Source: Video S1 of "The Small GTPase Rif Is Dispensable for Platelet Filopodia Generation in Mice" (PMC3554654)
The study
The authors made a constitutive RhoF knockout mouse and compared its platelets with those of wild-type littermates, asking whether Rif has a role in platelet shape change, including filopodia, and in other platelet functions.

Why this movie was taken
It is the wild-type control for live imaging of platelets on a surface coated with collagen-related peptide (CRP), an agonist of the collagen receptor GPVI; a matching movie shows RhoF knockout platelets. Washed mouse platelets were added to a coated plastic well holding buffer at 37°C (final 3×10⁷ cells/ml), under static conditions. Single panel, greyscale, live differential interference contrast (DIC); no fluorescent marker. Images were collected at 1 frame/s for 20 min, but the file has 600 frames. No clock or scale bar is visible in the first and last frames, and no scale is stated.

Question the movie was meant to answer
What do wild-type platelets do on a CRP-coated surface, do they change shape, and if so how and when?

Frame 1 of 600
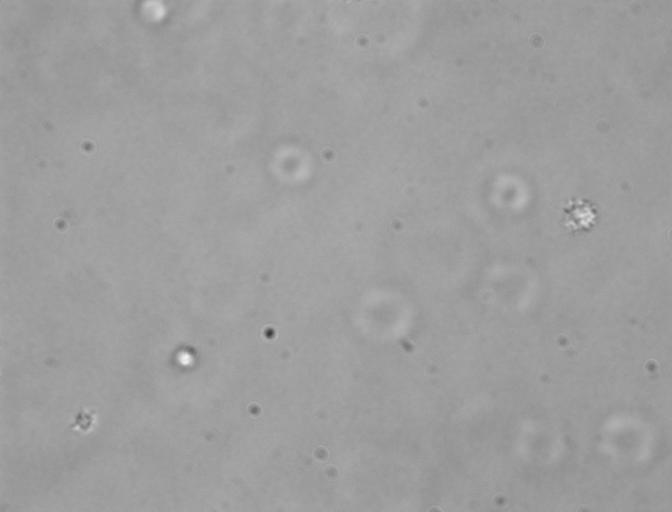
Platelets are small, anucleate cells that circulate as discs, held in shape by a marginal microtubule coil and a spectrin-actin skeleton. The CRP coating mimics exposed collagen. In other work, CRP clusters GPVI with its FcRγ chain, and signalling through Syk and PLCγ2 raises calcium, releases granule ADP, drives thromboxane production and activates integrin αIIbβ3. Actin then rebuilds the cell edge: bundled filaments push out filopodia, and Rac-driven branched networks fill in lamellipodia as the platelet flattens to cover a wound. Rif can drive filopodia through mDia formins in other cells, so these wild-type platelets set the baseline for whether losing it matters.

At this point, most of the surface has not yet been engaged. Several cells appear only as diffuse rings, so they are probably platelets still settling above the focal plane; without flow, gravity and diffusion must bring them to the ligand. One compact, rounded cell lies closer to focus and shows no projections. Two objects already have spiky margins. The smaller may be an early-activated platelet, while the larger, coarsely textured one could be a small clump or a contaminating crenated red cell. No spread platelet is visible, and the close-up area is bare apart from tiny specks, probably not cells, and one ring.

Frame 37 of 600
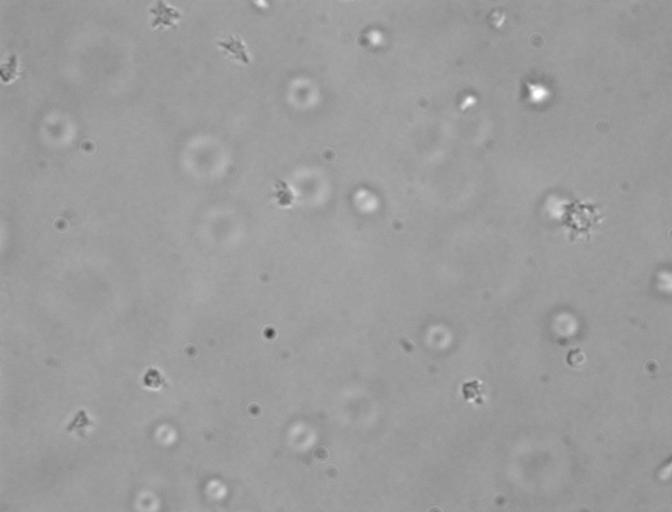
Platelets are now reaching the CRP surface and the first ones are activating, changing from smooth, rounded cells into small, spiky bodies. Several settle at lasting positions, and the one near the upper edge goes from compact to star-shaped, with several short projections, while its neighbour becomes jagged and elongated. These are probably filopodia, built from bundled actin after GPVI raises calcium and the resting skeleton is dismantled. No broad, thin lamella is visible, so protrusion precedes any spreading here.

Contact is still loose: a platelet beside the large spiky body changes from round to angular, touches it, then blurs as though lifting or tipping off the surface. Firm αIIbβ3 anchorage may not yet be established. The large body stays put and looks more radially spiked, but its identity remains unclear.

The focus shifted early on, so the sharpening of cells alone does not show landing. Many cells remain as rings, so recruitment is staggered.

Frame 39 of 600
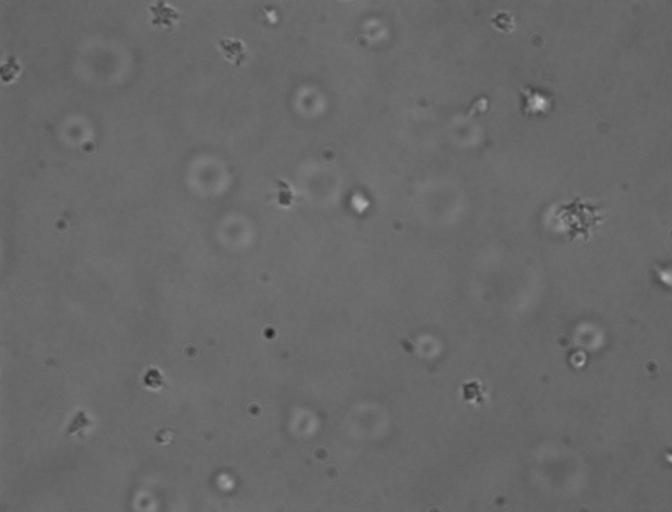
Platelets are still descending onto the CRP, and several already have irregular edges as they come into focus. Cells already attached stay equally sharp, so this reflects settling rather than refocusing; the overall dimming is not biological. Of two neighbouring platelets above the large spiky body, one gains a ragged, pointed margin, while the other resolves into a small body with a tail. Near the upper edge, a small round platelet becomes compact and jagged.

Such rapid roughening fits GPVI-triggered actin protrusion, but these cells may have extended filopodia before landing, perhaps helped by ADP or thromboxane from earlier arrivals. In other work, platelets probe a surface with short-lived filopodia while still mobile, before firm attachment (PMC7281675). Settling and rotation could also simply be revealing existing projections.

The response remains uneven: one small platelet below the large body stays round. The upper star-shaped cell holds its position, its elongated neighbour becomes more compact, probably partly by tilting, and none has formed a broad lamella.

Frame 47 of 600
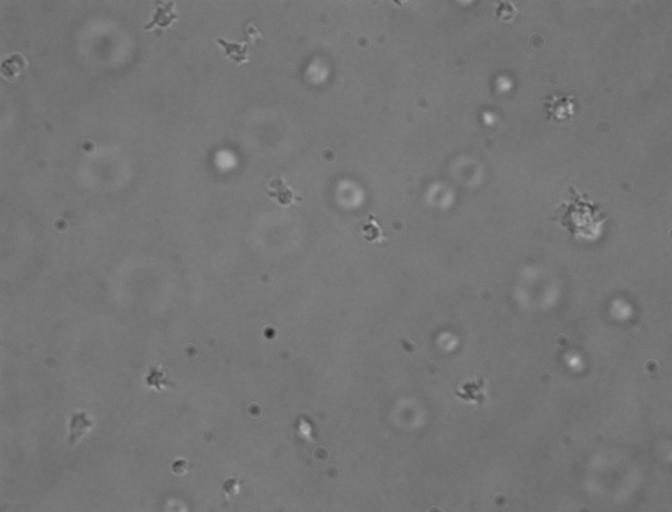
Attached platelets are now actively pushing out projections, which settling alone cannot explain. A compact platelet toward the lower left and another to the lower right keep their places while points and short arms appear around them. The upper star-shaped cell and its elongated neighbour each extend a longer, pointed arm, and the central platelet becomes lobed. This fits GPVI-driven actin bundling at the cell edge, with new CRP contacts perhaps sustaining the signal. All attached cells lose some contrast together late in the interval, as a focus change would cause, so flattening cannot yet be claimed; a left-edge cell that looks broader and smoother is equally uncertain.

Recruitment continues: a platelet near the centre descends out of blur, drifts a little and is spiky within a few frames. The small round one below the large body blurs again, so it was not firmly held.

Capture can also fail after a platelet has changed shape. The angular platelet that had blurred beside the large spiky mass now travels along it, from its left flank to its lower edge, without stopping. Contact is therefore not yet adhesion, and this passage says nothing about whether the mass is a clump.

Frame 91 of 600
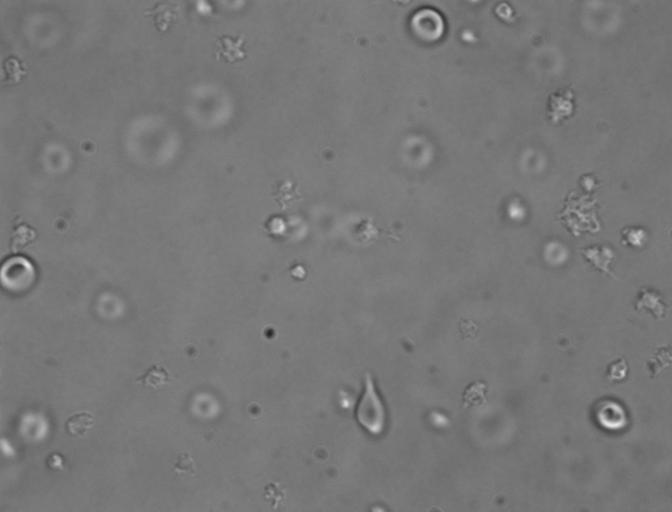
The platelets are now running through shape change as a sequence: landing, roughening, projecting, then flattening. One small platelet left of the right-hand cluster shows it well: it carries a fine process while still above the surface, settles as a bright, compact body, grows more points, and is now so thin that its DIC contrast has nearly vanished. Protrusion can therefore begin before attachment. The lowest of the lower-left cells becomes rounded and steadily loses relief, perhaps with early lamella filling between its projections. Most attached cells turned paler together soon after the last note, a focus change, so paleness alone does not prove flattening. Broad sheets are still absent.

Filopodia-like processes are lengthening too. The central platelet extends a tail about as long as its body while the body stays put, then the tail curls and shortens. A new arrival below the large body grows a fine process from one corner, probably by elongation of bundled actin. A bright newcomer settles beside the first central platelet, and a small one lands just above the large spiky body and is touching it.

The larger, smooth, dimpled discs are probably contaminating red cells; one teardrop form swings about a narrow end, as if tethered. Their smoothness argues against general crenation by the buffer. The platelet that was travelling along the large spiky mass drifts off it, so it was never captured.

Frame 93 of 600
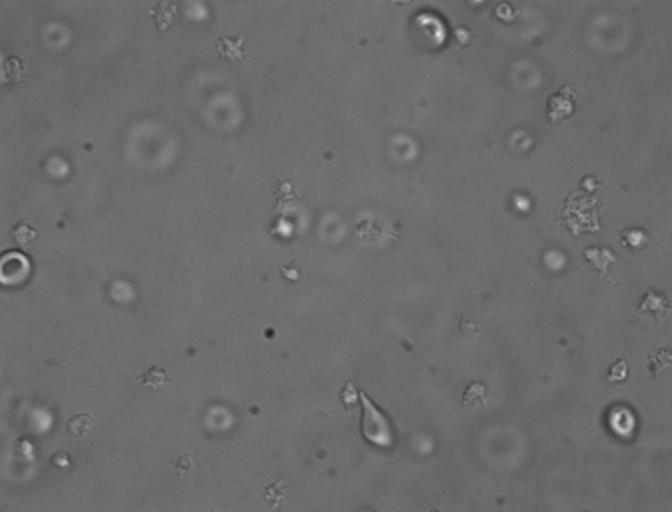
Newly arrived platelets are roughening almost as soon as they settle. The platelet beside the teardrop cell sharpens from a smooth blur into a pointed body, and a small, compact one near the centre grows points while still shifting sideways. Shape change therefore does not need firm anchorage; brief GPVI contact or soluble ADP and thromboxane could start it, though settling may also reveal existing projections.

Attached cells hold their positions and change little over so few frames. The upper star-shaped platelet keeps its rays, and the faint one left of the right-hand cluster remains a barely visible, broken outline, consistent with a very thin cell. The central platelet appears to lose relief and its tail fades, but an unfocused cell drifting above it makes this uncertain.

Capture is not assured: a smooth platelet right of the teardrop blurs and drifts away. The teardrop's narrow tip also moves, so it is probably not tethered there.

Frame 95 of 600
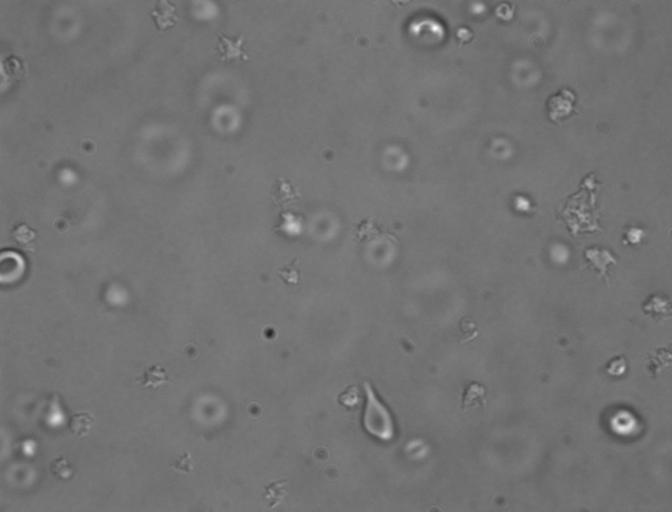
Contact with CRP is now turning compact platelets into flatter ones within very few frames. At the lower left, a bright, knobbly platelet elongates, then becomes a low-relief, irregular outline. The platelet beside the teardrop cell loses its pointed profile and broadens, and the small one near the centre loses relief while a process reaches upward. Probably the marginal coil and resting skeleton are giving way as actin rebuilds the edge, though tipping from edge-on to face-on contributes.

A smooth platelet right of the teardrop comes closer to focus without spikes, so any ADP or thromboxane present has not activated every nearby cell; surface contact probably matters more.

The drifting cell has moved off the central platelet, whose relief and short tail persist, so overlap explains its apparent fading. The faint cell left of the right-hand cluster regains a curved edge, so its thinning was not steady. The small platelet that landed just above the large spiky body now looks joined to it, the first sign that this mass may be a growing platelet clump.

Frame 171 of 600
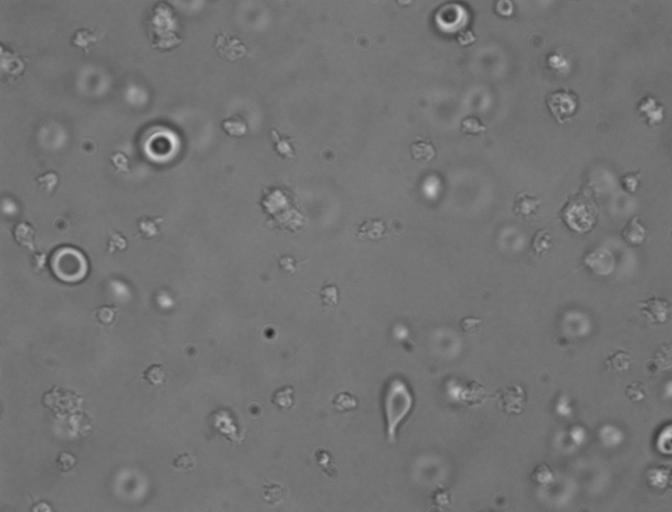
One attached platelet now takes a different course from the spiky ones: it swells into a smooth, round body. The cell below the large spiky body first stretches into a tailed form, then from about frame 130 bulges on one side into a smooth, low-relief dome while its granular part stays at the edge and its fine process thins and disappears. The smooth, one-sided, ruffle-free bulge resembles the membrane ballooning that collagen-stimulated platelets show in other work (PMC6012506), although a thin, Rac-driven lamella cannot be excluded. Most other attached cells stay spiky. The upper star-shaped cell keeps its rays until the very end, when they look shorter, and the arched platelet right of the teardrop becomes compact and granular without clearly spreading. A newcomer beside it lands and flattens within about ten frames, and a thin process then joins the two.

Newcomers also settle on or against attached platelets, enlarging groups at the centre, lower left and upper edge, probably through αIIbβ3 bridges and released ADP. The small platelet on top of the large spiky body is drawn into its outline, so that mass probably is a platelet clump. The mass later loses its arms and rounds up, perhaps by actomyosin contraction. The teardrop cell turns right round, so it was not stably tethered.

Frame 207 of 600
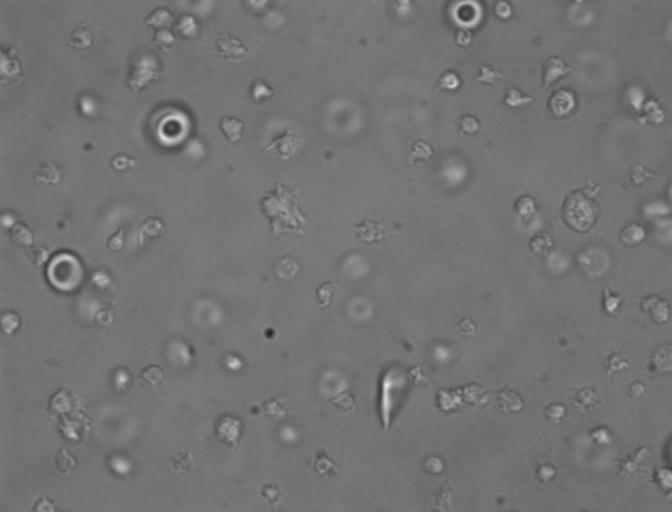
Attached platelets keep rebuilding their edges, so the shape change is not one-way. Between the two ring-shaped red cells on the left, two neighbours go from compact and spiky to elongated forms with a single pointed arm, then to curved, tailed bodies, while a nearby pointed cell broadens into a low-relief patch. The upper star-shaped cell lengthens its rays again, and the large spiky body, after rounding up, regrows short spikes. Actin bundles are probably assembling and collapsing repeatedly while GPVI signalling continues.

Two platelets take a smoother course. The small tailed one below the central group loses its tail and, within about ten frames, swells from a compact body into a smooth, round, granule-speckled disc. The one below the large body completes its rounding and then hardly changes, with granular material held to one side. Such fast swelling followed by a still, ruffle-free rim fits procoagulant ballooning better than a crawling lamella, though DIC alone cannot prove it.

Recruitment remains brisk. Two newcomers in the upper right land and are already pointed within a few frames, then hold position. The central group flattens into a jagged patch, and platelets right of the teardrop now form a chain, probably through contacting processes. The two red cells tip and right themselves, so they are held loosely, if at all.

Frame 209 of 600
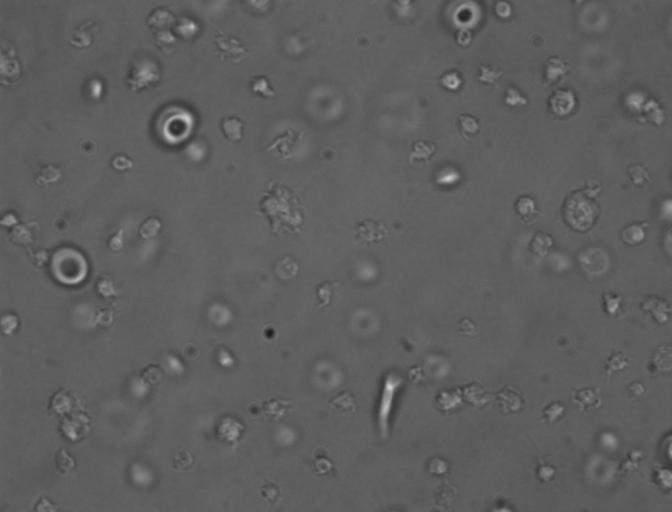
Attached platelets are pulling in long arms while keeping their footholds, so protrusion and retraction are proceeding side by side. In the upper right, the triangular platelet becomes a compact, ragged body, and the pointed one below it shortens into a lobed form. The elongated platelet right of the large spiky body also loses its tail and becomes rounder. Actin-bundle disassembly or myosin II contraction could explain this. Of the two tailed neighbours on the left, one resorbs its curved tail and becomes oval while the other keeps its own, so the retraction is local to each cell, although a blurred cell passing behind complicates the view.

Just right of the lower ring-shaped red cell, a newcomer settles from a bright, smooth body to a round one, then a ragged one, within two frames, matching the rapid roughening on CRP seen before. By contrast, a cell right of centre sharpens into a smooth, lens-like profile, probably a still-resting disc turning edge-on before firm contact.

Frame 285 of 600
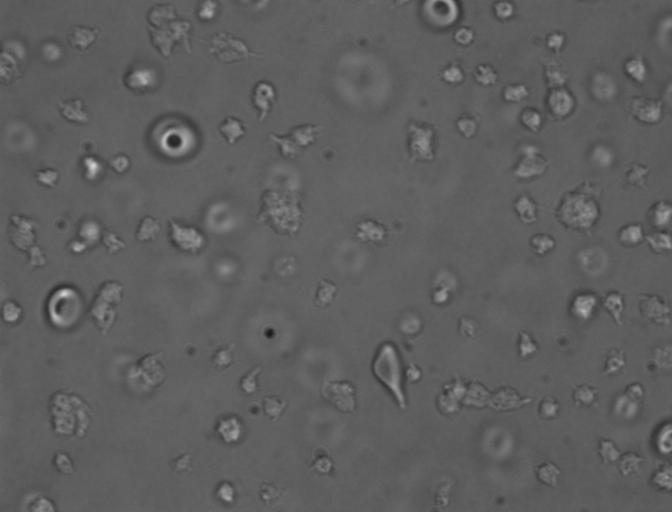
The platelets are now joining into multicellular patches as well as changing shape one by one. At the left edge, a newcomer and its attached neighbours become one elongated, ragged group, and two platelets beside the lower ring-shaped red cell end up as a single patch. The chain right of the teardrop closes its gaps. These contacts persist, so overlap alone is unlikely; αIIbβ3 bridging, helped by released ADP and thromboxane, is the probable cause. A lobed body right of the left-hand pair lands and sharpens into a pointed patch, perhaps having clumped before arrival.

Individual edges stay dynamic. The smooth platelet right of the upper red cell keeps its place but gradually becomes a star, while a small oval one left of that red cell grows a long process, loses it, protrudes again and rounds up. Near the upper edge, a ragged platelet stretches and extends a long tail. Filopodia-like protrusion therefore continues late. The two pale, smooth discs, by contrast, keep still rims throughout, as inert balloons would.

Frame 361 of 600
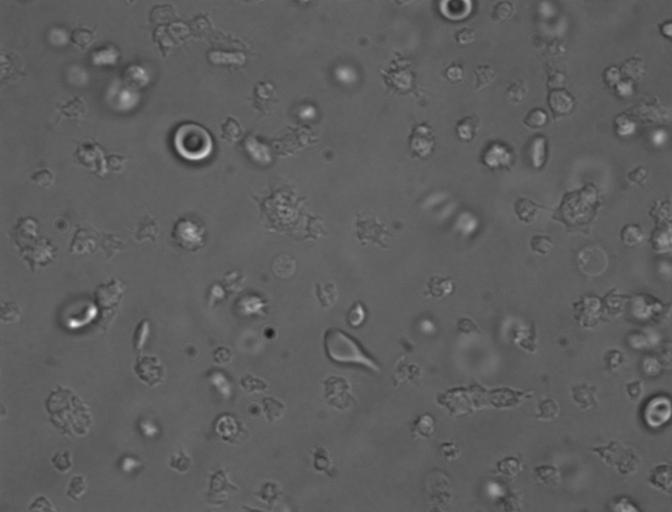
Platelet clumps are now growing and tying themselves to neighbours. The large spiky body and the attached platelet to its left become joined by a thin, straight process that persists for most of the interval, probably an actin-filled filopodium holding an αIIbβ3 contact; a contaminating crenated red cell would not be expected to do this. At the upper edge, the long-tailed platelet and the stacked group beside it close into one patch. The central clump has a granular middle and a fringe of fine rays, and a small newcomer settles against its lower right. Below and left of the upper red cell, a newcomer joins two neighbours; their spiky outlines close into one patch. The chain right of the teardrop closes up further.

New arrivals follow the familiar sequence. One above the central field lands jagged and broadens into a fringed star, while another, above the dark speck, comes into focus with a fine process already out, then becomes spiky. Near the right-hand clump, however, a smooth disc turns edge-on and stays spikeless, so activation remains selective.

The sudden thinness of many attached cells in this very frame, including the left-hand row, is a brief focus change toward the surface; it exposes low fringes and does not show that the cells have just flattened.

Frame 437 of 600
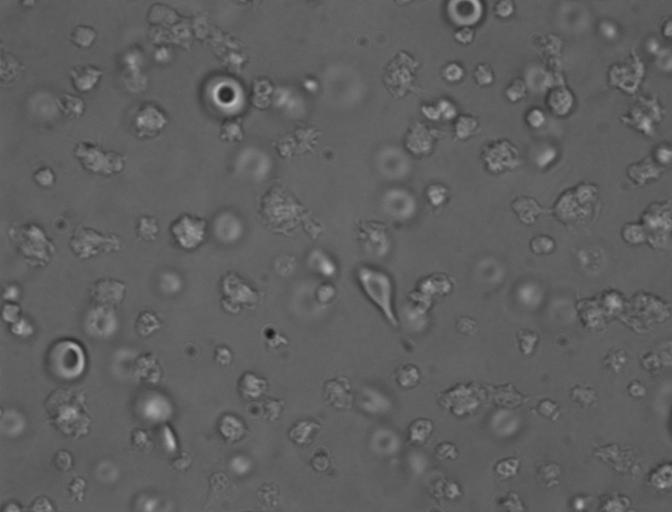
The platelets are now consolidating mainly by joining neighbours, with few turning into broad, smooth spread cells. Below and to the left of the central clump, three separate platelets quickly become one fringed clump, which then stays put and becomes compact and lobed. Above and to the right of the teardrop, rounded newcomers gather beside an attached platelet and end as a tight cluster. The left-hand pair also becomes one continuous ragged patch. Released ADP and thromboxane probably help by activating αIIbβ3 on arriving cells, with fibrinogen bridging them and actomyosin perhaps tightening the groups. The thin link between the large spiky body and its left neighbour persists, so that contact is firm.

Protrusion remains reversible. The central clump's fringe shortens and regrows, with single arms reaching out and withdrawing, although it ends broad and ragged. A lobed platelet near the centre, above the teardrop's starting place, rounds up and stays round, probably by resorbing its processes. The two pale, smooth discs persist without moving their edges.

The red cells tip and shift, and the teardrop turns and moves, so neither is firmly held, unlike the platelets that have settled into patches.

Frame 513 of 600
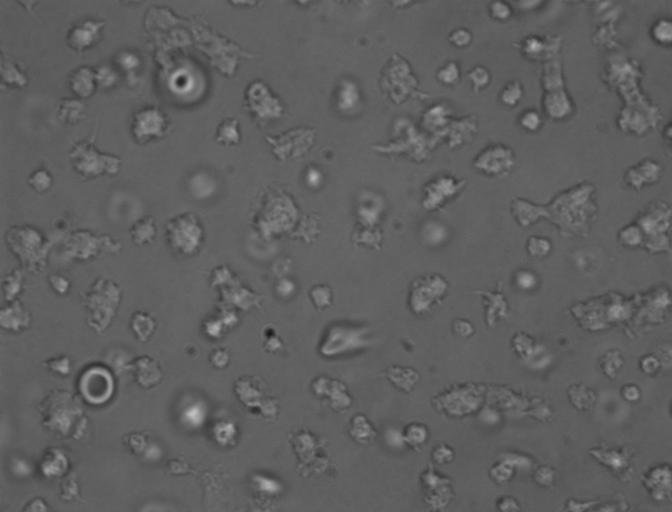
The platelet groups are now spreading and linking up while new platelets keep joining. In the upper field, beside a fringed star-shaped cell, separate platelets and newcomers close into one ragged patch, which then sends out a long, tapered arm. The thin bridge between the large spiky body and its left neighbour persists and thickens as the body itself broadens into a wedge, so it is probably a lasting αIIbβ3-dependent contact reinforced by actin. Two bright newcomers settle against the clump below and left of the central clump and lengthen it. That smaller clump also regrows fine arms, so its earlier compaction was not an end state.

At the left edge, compact, rounded platelets become pointed and then ragged patches, again with projections before flattening. A newcomer right of the teardrop repeats the start: it lands, roughens, then grows long processes as a star, so late arrivals still respond. Edges stay fringed, with few smooth lamellae. The pale disc below the large body loses contrast along its rim, perhaps as the balloon begins to collapse.

One red cell drifts past attached platelets and another hovers beside the upper patch, tipping without being fixed, which argues against nonspecific sticking.

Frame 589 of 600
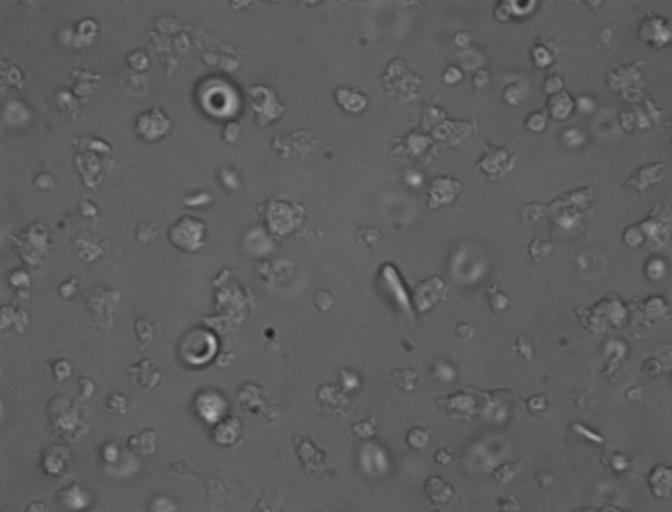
The platelets' patches keep absorbing newcomers while some single cells withdraw their processes. The clump below and left of the central clump takes in its two bright newcomers, which lose relief until the group becomes one ragged sheet, probably as actin spreads them on CRP and over neighbours. A blurred newcomer comes down onto the lower side of the large spiky body and stays there as a bright lobe, and another platelet settles against the smaller pale disc below the central clump, so even a smooth, inert-looking cell can sit beside new adhesion.

The star right of the teardrop shortens its arms into a compact body, probably through actin-bundle disassembly and myosin II contraction, and stays compact. This retraction belongs to one cell: the bridge between the large spiky body and its neighbour, the upper-edge patch and the central clump stay in place. Their paler, rounder look at the very end comes with a general fading of attached cells, including the small platelet beside the dark speck, so it is best read as focus drift and not detachment.

Smooth, rod-like profiles are probably resting discs seen edge-on, so even now soluble agonists have not activated every platelet. The red cells keep drifting and turning, again without firm capture.

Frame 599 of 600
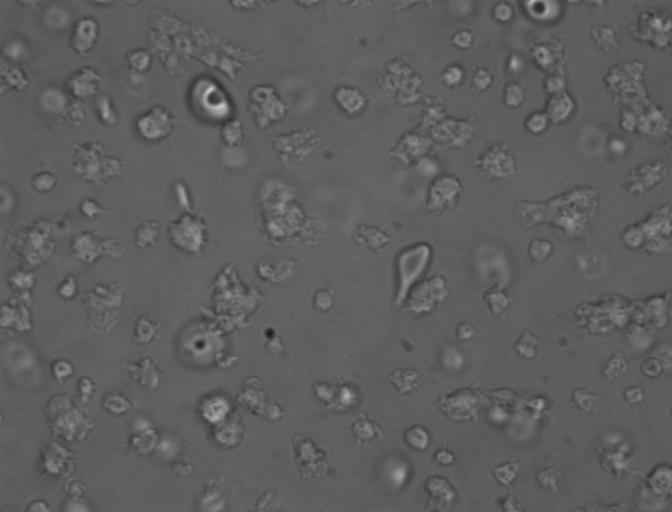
The platelet patches remain anchored and ragged. The upper-edge patch, the bridge beside the large spiky body and the small platelet near the dark speck all show clear outlines again in their old places, as focus returns, so these attachments are lasting ones.

Clump growth continues. A blurred platelet approaches the central clump, whose rim stays uneven, and by the end a rounded lobe has come into focus on its upper side, lengthening it. Capture through αIIbβ3 and fibrinogen is likely, but attachment is too recent to be certain. The bright newcomer on the lower side of the large spiky body holds its place, which makes capture there more convincing.

Smooth, rod-like platelets tumble over activated ones without sprouting, so surface contact still seems to matter more than soluble agonists. The teardrop turns from edge-on to face-on and the red cells tip, none firmly held. Wild-type platelets thus end as a mixture of fringed clusters and ragged single cells, with few smooth lamellae.

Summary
Platelets sense CRP through GPVI. Other work indicates that this raises calcium, releases ADP and thromboxane, activates αIIbβ3 and rebuilds cortical actin. At frame 1 the surface is nearly bare and most cells are still settling. By frames 37–47 the first attached platelets are jagged or star-shaped and sprout arms while staying in place. By frame 91 some have long, thin processes and a few have become very thin. Between about frames 130 and 190 two platelets swell into smooth, round discs, while the spiky ones keep growing and retracting processes. The number of separate stationary bodies rises steeply until about frame 285 and then roughly levels off, as newcomers increasingly join existing groups, probably through αIIbβ3 and fibrinogen. A thin process links the large spiky body to its neighbour from about frame 292 and thickens into a lasting bridge by frame 513. By frame 599 fringed, granular clusters stand among ragged single cells and bare surface. Arrival is staggered, so early and late stages coexist. Red cells move without lasting capture. Frame numbers cannot be converted reliably into minutes, because the file's timing is uncertain.

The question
Yes: wild-type platelets change shape on CRP. Compact cells roughen within a few frames of settling (37–47, 93, 209), extend filopodia-like processes (47, 91, 207), then often become low-relief, fringed cells. Some carry a process before they land (61–64), as in other work where platelets probe the surface with filopodia before firm attachment (PMC7281675). Few form broad, smooth lamellae, and protrusion stays reversible. Many join clusters (from about 171, mostly 285–599). The movie answers clearly whether they change shape, and in what general order, but only partly how and when. DIC does not identify actin structures, and focus changes (frames 7–15, about 50, 361 and 580–590) mimic flattening or fading. It cannot show whether Rif matters without the knockout movie.

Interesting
1. Two platelets become smooth, round, pale discs. The one below the large spiky body bulges from one side from about frame 130 and is round by about 181; the one below the central clump swells within about ten frames (179–190). Both then keep a still, ruffle-free rim for well over 200 frames, with granular material inside; the first fades after about 437 and leaves a faint rim and granules at 599. This looks more like membrane ballooning, a procoagulant response to collagen in other work (PMC6012506), than a lamella; moderate confidence. Test with annexin V, a calcium dye and labelled actin.

2. Some smooth, rod-like platelets stay spikeless beside activated clusters (361, 599). Surface contact may matter more than soluble agonists, or these cells may be less responsive; moderate confidence in the observation, low in the cause. Test with apyrase plus indomethacin, and by calcium imaging before and after landing.

3. Later platelets often settle on or beside attached ones (171, 437, 513, 599) although bare surface remains. Patches may recruit them through αIIbβ3; moderate confidence, since chance landing is not excluded. Compare landing positions with random placement, with and without αIIbβ3 blockade.

